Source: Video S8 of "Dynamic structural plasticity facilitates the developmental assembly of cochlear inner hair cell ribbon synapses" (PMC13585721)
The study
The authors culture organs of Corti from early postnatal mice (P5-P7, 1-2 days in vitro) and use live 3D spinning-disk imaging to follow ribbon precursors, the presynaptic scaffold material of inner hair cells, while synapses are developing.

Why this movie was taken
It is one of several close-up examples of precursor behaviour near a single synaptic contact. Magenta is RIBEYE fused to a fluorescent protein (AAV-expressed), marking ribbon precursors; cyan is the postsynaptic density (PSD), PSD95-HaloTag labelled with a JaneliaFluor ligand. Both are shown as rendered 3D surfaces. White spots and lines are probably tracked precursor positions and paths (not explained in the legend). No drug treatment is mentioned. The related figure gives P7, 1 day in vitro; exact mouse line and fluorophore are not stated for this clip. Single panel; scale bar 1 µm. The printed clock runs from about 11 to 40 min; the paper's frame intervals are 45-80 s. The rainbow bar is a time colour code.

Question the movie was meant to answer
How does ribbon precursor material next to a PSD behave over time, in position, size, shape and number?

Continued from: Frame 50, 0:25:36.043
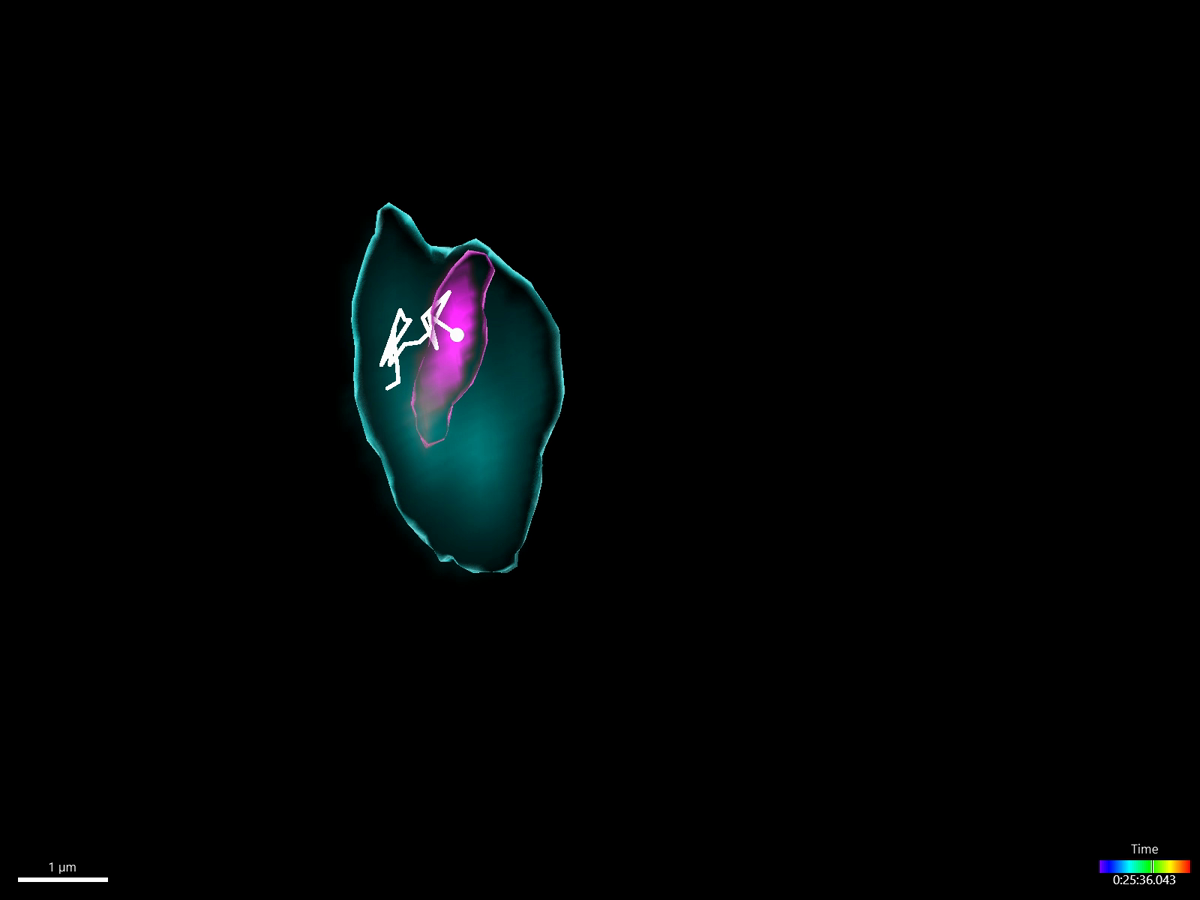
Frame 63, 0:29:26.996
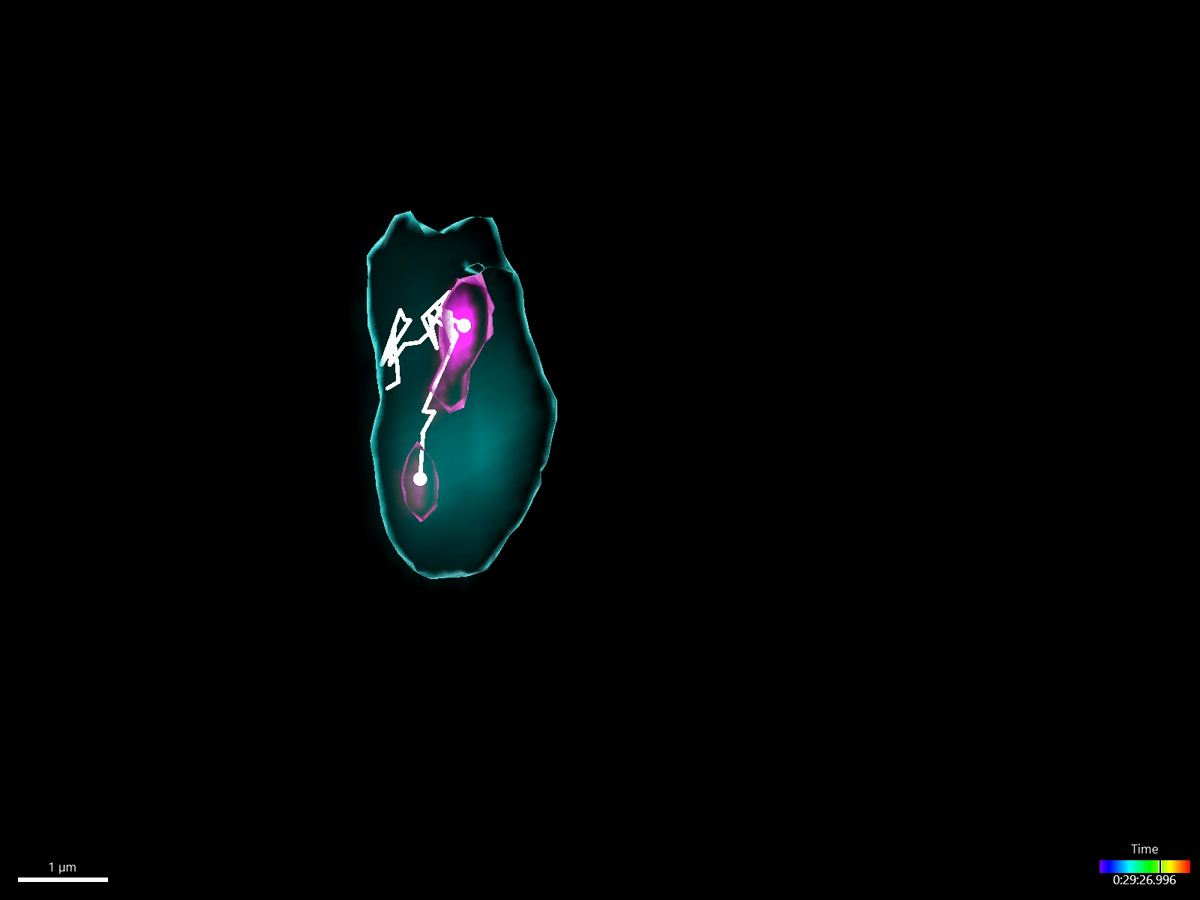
The ribbon precursor has divided into two bodies that both stay at this contact, the first convincing fission in the movie. The dim tail that nearly pinched off earlier is probably the material now separating, so my threshold explanation for it weakens. The tail becomes a separate tracked RIBEYE object one step after the last image, but that first split could be the surface-fitting dividing one body, because the two still touch.

The division is not a clean cut. The link narrows almost to nothing by about 27:58, broadens again by 28:34 while the larger body stretches past the PSD's notched edge, and only then gives way. By the end a gap of about 0.35 µm lies between the bodies and their centres are 1.75 µm apart, up from 1.1 µm. A flexible scaffold bridge would behave this way; so would two loosely joined precursors.

The smaller, dimmer body makes most of the final separation, moving about 0.5 µm along the PSD in one step of about 47 s while the PSD95 patch barely shifts. A motor pull or release of a weak link could do this. The larger body draws back within the PSD outline, consistent with a loose tether.

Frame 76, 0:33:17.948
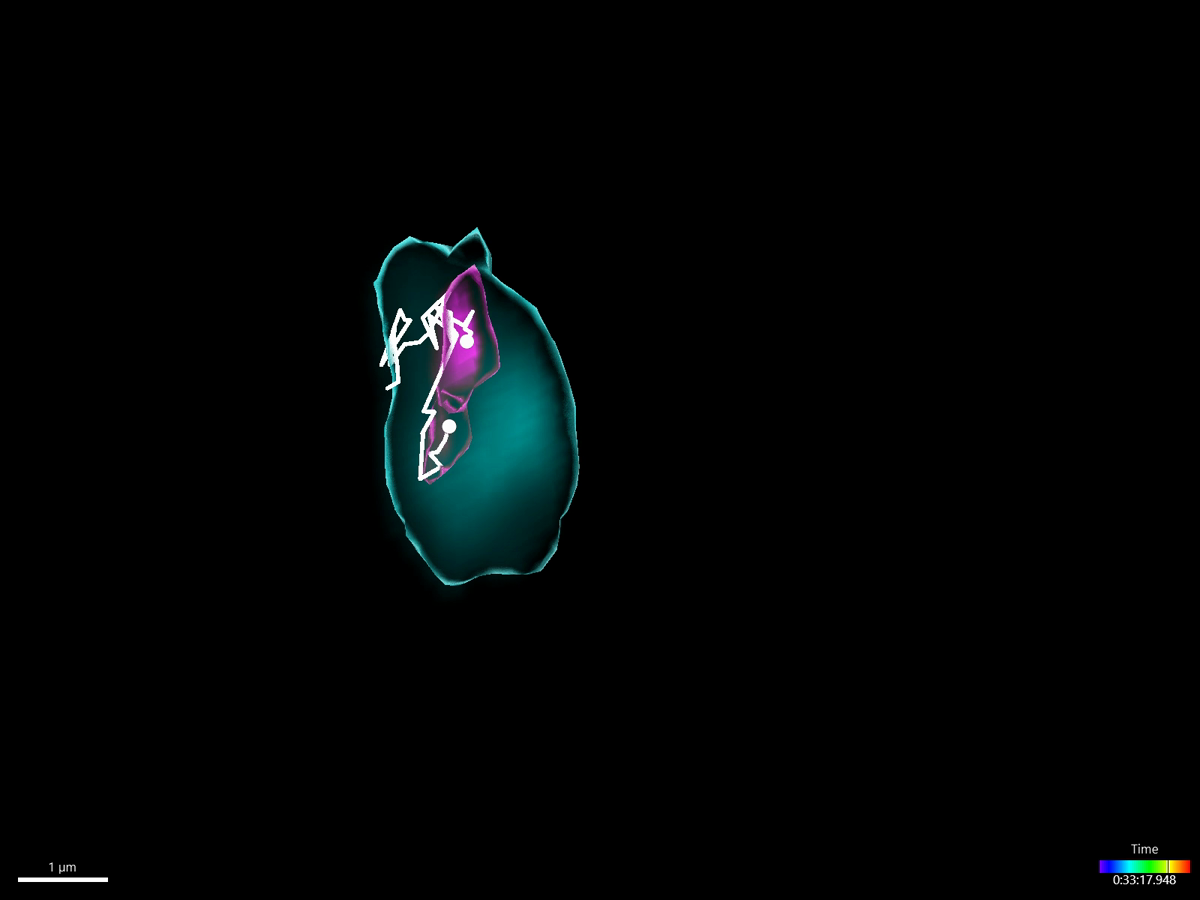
The two ribbon precursors touch, part and touch again, so the fission looks reversible, and linked precursors coming apart and rejoining now seems at least as likely as a lasting split. Their tracked RIBEYE centres stay about 1.75 µm apart for the first minute, then close to just under 1 µm by the end. At 31:49 the larger body lengthens to nearly 2 µm and reaches the smaller with a thin tip; by 32:42 a narrow gap separates them; at 33:18 they touch once more but remain two objects. The smaller, dimmer body does most of the approach, moving about 0.7 µm while the larger shifts under 0.2 µm. The PSD95 patch drifts sideways by 0.2-0.3 µm, which cannot explain movement along its length. A slow pull or an elastic scaffold link could; diffusion within a confined zone is also possible.

Before the first touch, the dim body briefly swells to about 1.6 µm, almost as large in projection as its partner, and shrinks again. RIBEYE might pass between them, but shifting surface boundaries could produce the same effect. No completed fusion is visible. The PSD's thin protrusions retract within a minute or so, with no precursor following them.

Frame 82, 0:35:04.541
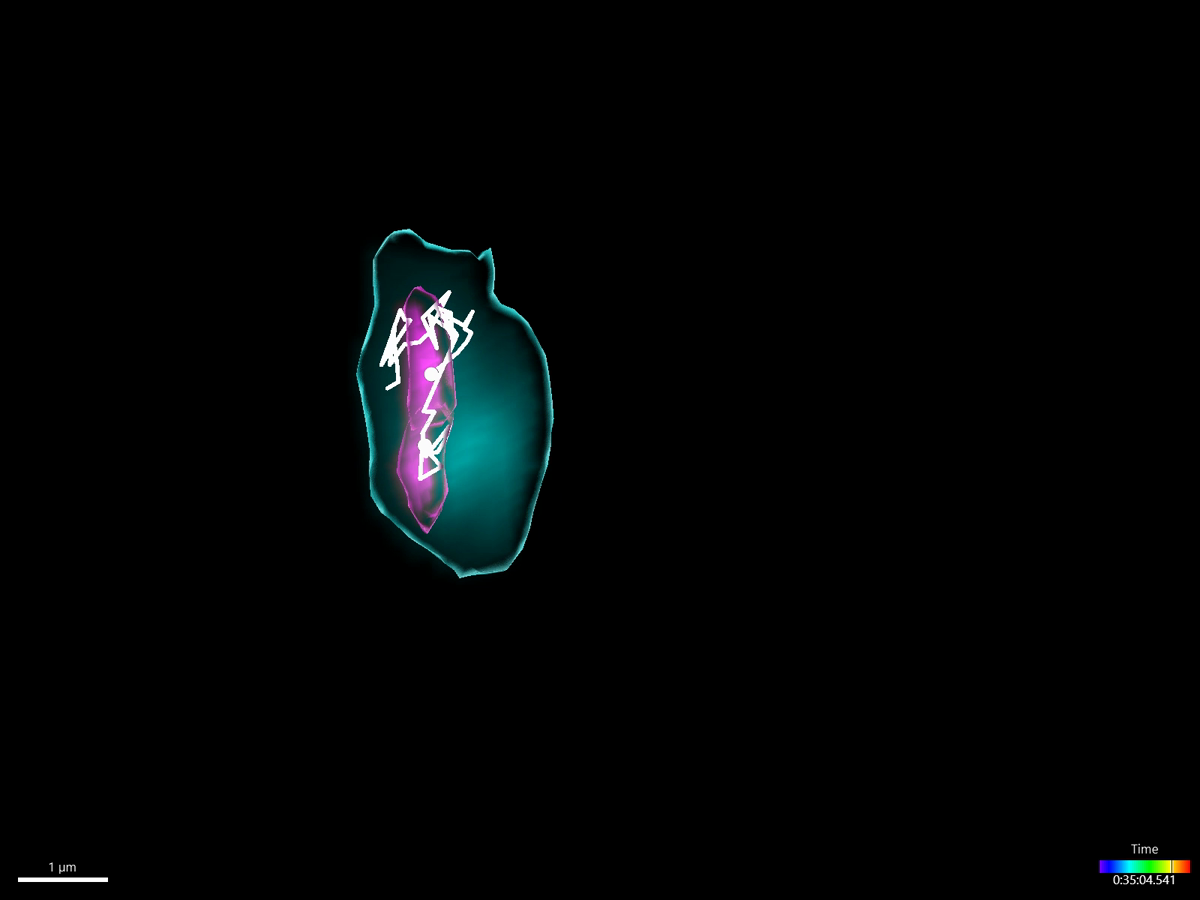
The two ribbon precursors line up end to end without completing fusion, so this contact holds a jointed pair rather than one consolidated ribbon. Their tracked RIBEYE centres first separate from about 1.0 to 1.2 µm, then close to 0.8 µm by the end. The touching bodies form a narrow rod about 2.7 µm long, but are still tracked as two objects. The larger does most of the closing, moving about 0.4 µm more than the PSD95 patch's sideways shift of roughly 0.25 µm. Either partner can therefore move, which fits an elastic link or confined drift better than one precursor being hauled in.

The smaller body spreads into a ragged, dim form with a nearby RIBEYE speck, then becomes compact and nearly as bright as its partner. It may have gained scaffold from the larger body or from small precursors, or simply condensed; threshold noise probably exaggerates the ragged stage. Calling it the dim body no longer fits. Both precursors remain within the PSD's projected outline.

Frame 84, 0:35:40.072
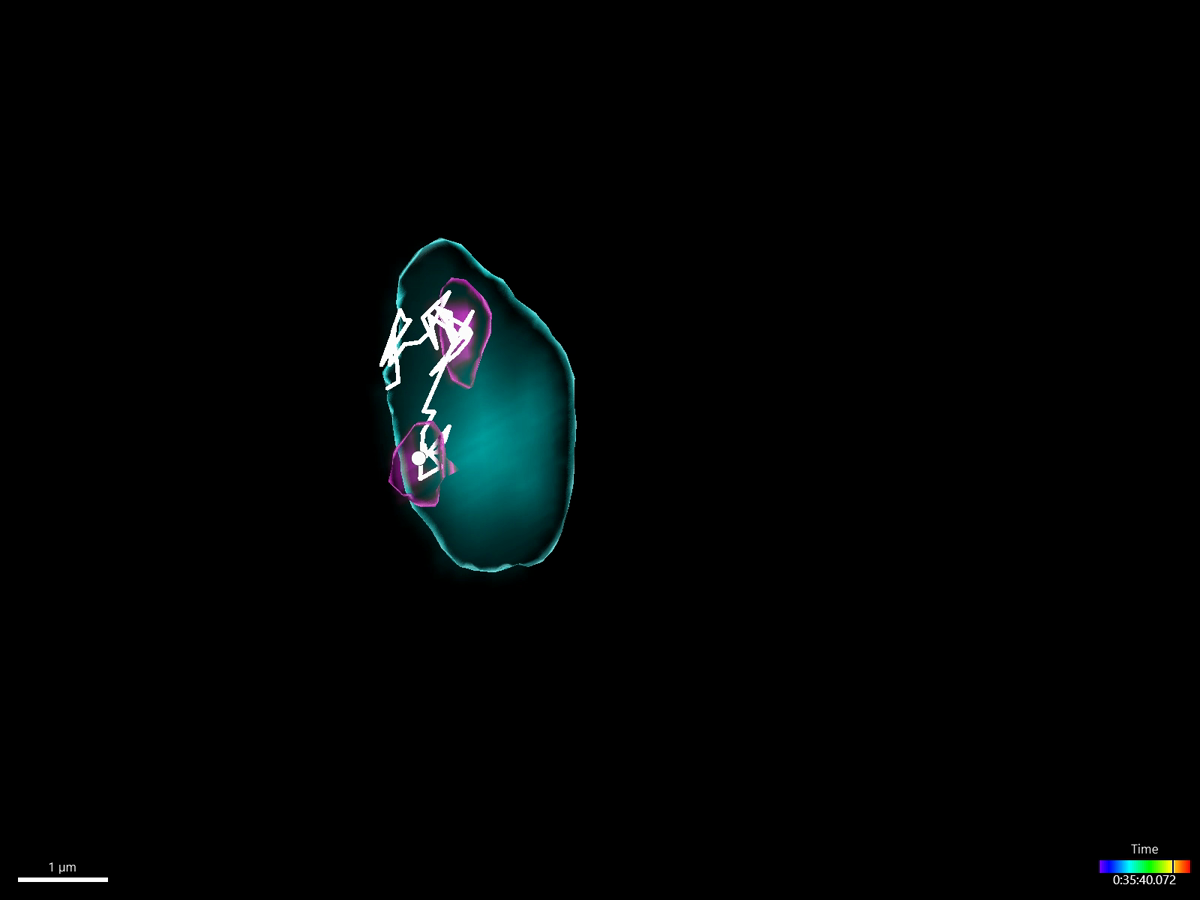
The two ribbon precursors come apart again, so the end-to-end rod was a transient contact and not a step that committed them to fusion. Their RIBEYE centres separate from about 0.8 to 1.5 µm between two successive images, about 47 s apart, leaving a gap of roughly 0.6 µm; this weakens my "jointed pair" reading, though a thin, unlabelled or sub-threshold link could still span it.

The larger body moves about 0.5 µm along the PSD, and also shifts sideways by about as much as the PSD95 patch (roughly 0.3 µm), as expected if it is held at this contact. The smaller body barely moves while the PSD shifts, so it ends up overhanging the PSD's edge. It may be more weakly attached here, or held by something else in the hair cell, such as a microtubule.

Both bodies are shorter and dimmer. Because they dim together, tilting or a change in focus or threshold is likelier than scaffold loss. The PSD's notched end smooths into a taper.

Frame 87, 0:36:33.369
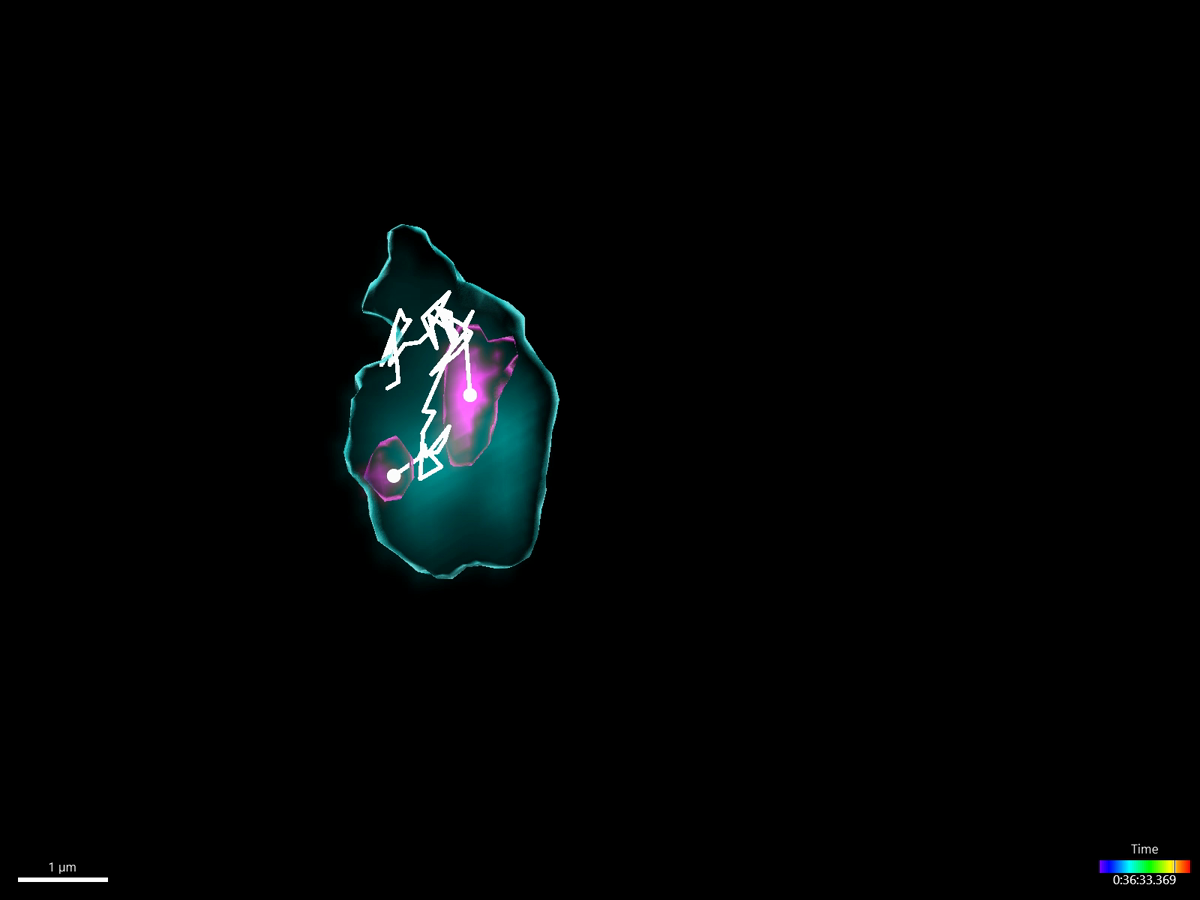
The larger ribbon precursor turns back toward its partner, so the latest separation was also temporary, but the two do not touch this time. Its tracked RIBEYE centre moves about 0.7 µm along the PSD in one imaging step, closing the distance between centres from 1.5 to 1.2 µm and the gap to about 0.4 µm. The PSD95 patch shifts sideways by 0.2-0.3 µm without carrying it along, so it ends nearer the middle of the contact. Pivoting on a loose tether or a brief motor pull could do this. The smaller precursor instead moves sideways with the PSD and lies almost wholly within its outline again, which weakens my suggestion that something else was holding it.

The larger body lengthens from about 1.2 to 1.6 µm, broadens and brightens strongly, so its earlier dimming was probably tilt or focus, not lost scaffold. The smaller one shrinks to about 0.7 µm. RIBEYE transfer across the gap is unlikely, because exchange between separate ribbons takes hours in zebrafish hair cells (PMC5547071).

PSD95 itself now resolves into two ridges about 0.9 µm apart, one nearer each precursor. This could be two close densities or one patch rearranging or tilting. The PSD also regrows a dim necked lobe, which neither precursor enters.

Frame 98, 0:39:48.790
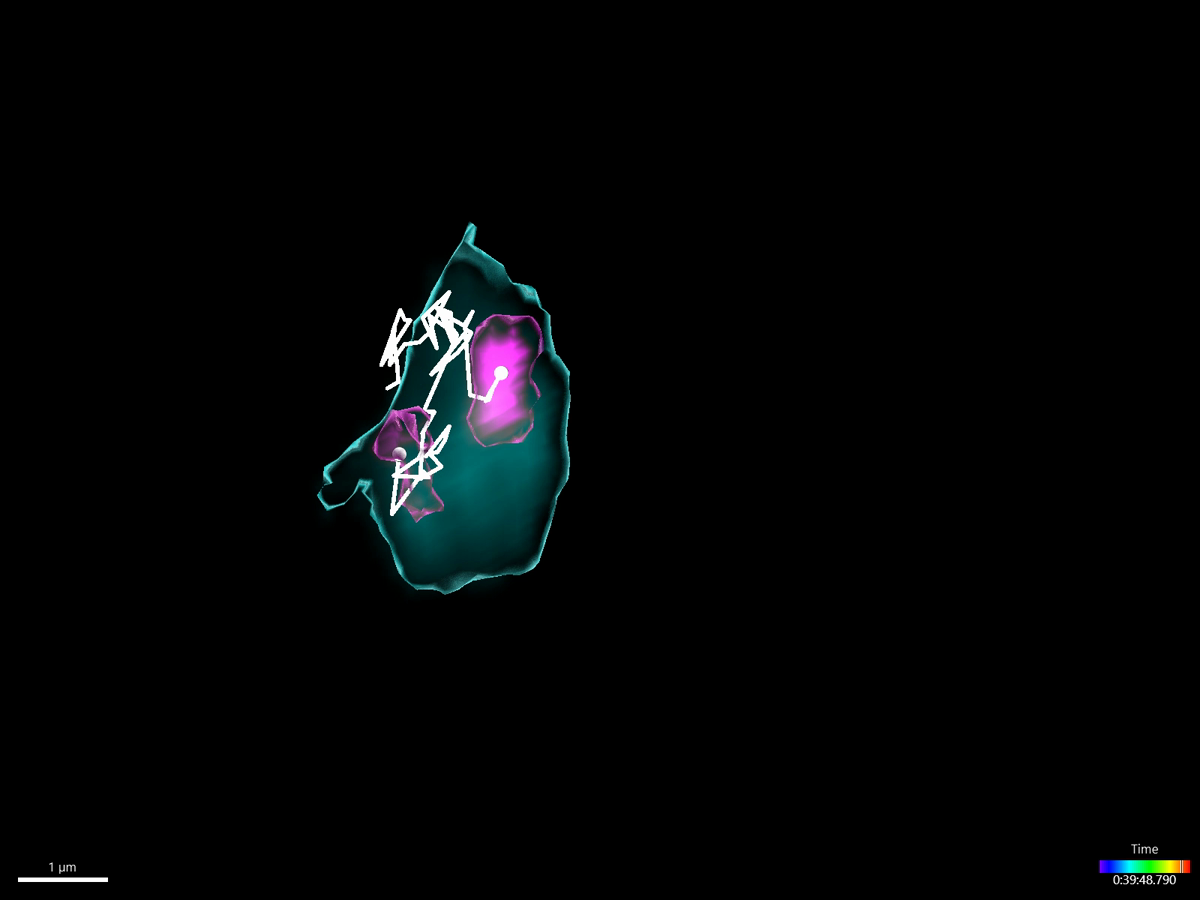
The two ribbon precursors come almost into contact and then move apart again, so this contact still holds two confined bodies and not one consolidated ribbon. Their tracked RIBEYE centres close from 1.2 to about 1.1 µm by 37:27, when their edges meet or nearly meet in projection, then widen to about 1.6 µm and end 1.45 µm apart.

The smaller precursor drives most of this, moving outward about 0.6 µm and then back along the PSD by almost 0.7 µm in the last step of about 47 s. The PSD95 patch shifts only about 0.2 µm, so a loose tether or brief motor pull fits better than drift. Redistribution of scaffold could also move its centre: the body stretches, shrinks, then reappears as a brighter lobe and a dim fragment. This could be renewed fission or weak RIBEYE crossing threshold; only one centre is tracked.

The larger precursor stays bright and connected, now nearer the flank opposite its track's start. The PSD95's two ridges persist to about 38:02, then give way to one dominant bright region beside the smaller precursor's flank by 38:55. The side protrusion appears, vanishes and regrows, so local PSD95 edges remain unstable.

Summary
Inner hair cells build ribbon synapses by gathering RIBEYE scaffold, which will tether vesicles, opposite the neuron's PSD95-marked density. From other work, precursors travel partly on microtubules, slowly and with stops (PMC11042220), and merge into fewer, larger ribbons (PMC12286606); they also frequently divide (PMC11042220). Here, one PSD patch persists throughout. No precursor is displayed at 11:05; one appears beside the PSD by about 11:24, probably when its track or rendering starts.

Until about 19 min it slides and rocks along one flank, changing from bar to dumbbell and back without dividing. From 19 to 25:36 it shifts inward, returns and shifts inward again, partly with the synapse. Its dim tail then becomes a second tracked body: the link nearly parts at 27:58, broadens again by 28:34, and a clear gap opens by 29:27. The two bodies touch at 31:49, part, touch again at 33:18, line up end to end at 35:05, separate by 35:40, and nearly meet and separate again by 39:49.

Both stay at this contact, and no lasting fusion is seen. Loose tethering is the simplest explanation, and confined tracks in these cells have been interpreted as membrane-anchored ribbons (PMC11042220). Motor pulls remain possible, since the early slide matches the published microtubule-associated speed. Synapse or tissue drift adds to the motion.

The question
The movie answers this partly. Position is clearest: precursor material moves back and forth over the PSD but does not leave (16:43, 25:36, 39:49). By the end, the larger body's centre lies about 1.3 µm from its track's start, mostly sideways, while the PSD patch has shifted sideways by only about 0.2 µm. Shape changes repeatedly between bar, dumbbell and tapered forms. Number rises from one to two tracked bodies by 29:27, and they later touch and part (31:49, 33:18, 35:05, 35:40). Size is uncertain, because tilt, focus and thresholding alter the surfaces. Images are about 47 s apart, so faster events are missed. One contact without a perturbation cannot show how common this is, whether fission is true division or loosely joined precursors separating, or which force moves them.

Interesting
1. Contact between precursors does not commit them to fusion: the end-to-end rod at 35:05 is apart in the next image. In zebrafish, events counted as fusion stayed together for at least 5 min or to the end of the recording (PMC12286606); none here does after the split. Fusion may need a slower cross-linking step. I am fairly sure of the separation, less sure that the bodies truly touched. Two-colour or photoconverted RIBEYE with super-resolution imaging would show contact and mixing.

2. The smaller body brightens and dims while beside its partner (33:18-36:33), which could mean scaffold exchange. In zebrafish, RIBEYE spreads within one ribbon in about a minute but takes hours to pass between separate ribbons (PMC5547071), so exchange is plausible only while the bodies are joined. Confidence is low, since tilt and threshold also fit. Photobleaching one body and measuring recovery, with total RIBEYE summed in 3D, would test this.

3. PSD95 protrusions grow and retract within minutes, and precursors do not follow them into the lobes. From 36:33 to 38:02 PSD95 also forms two ridges about 0.9 µm apart, one nearer each precursor, so two close densities remain possible. Confidence is moderate for the lack of following, but low for real PSD remodelling. A bouton membrane marker and fixed beads would separate remodelling from surface noise; Bassoon loss or nocodazole could separately test whether tethers or microtubules confine the precursors.

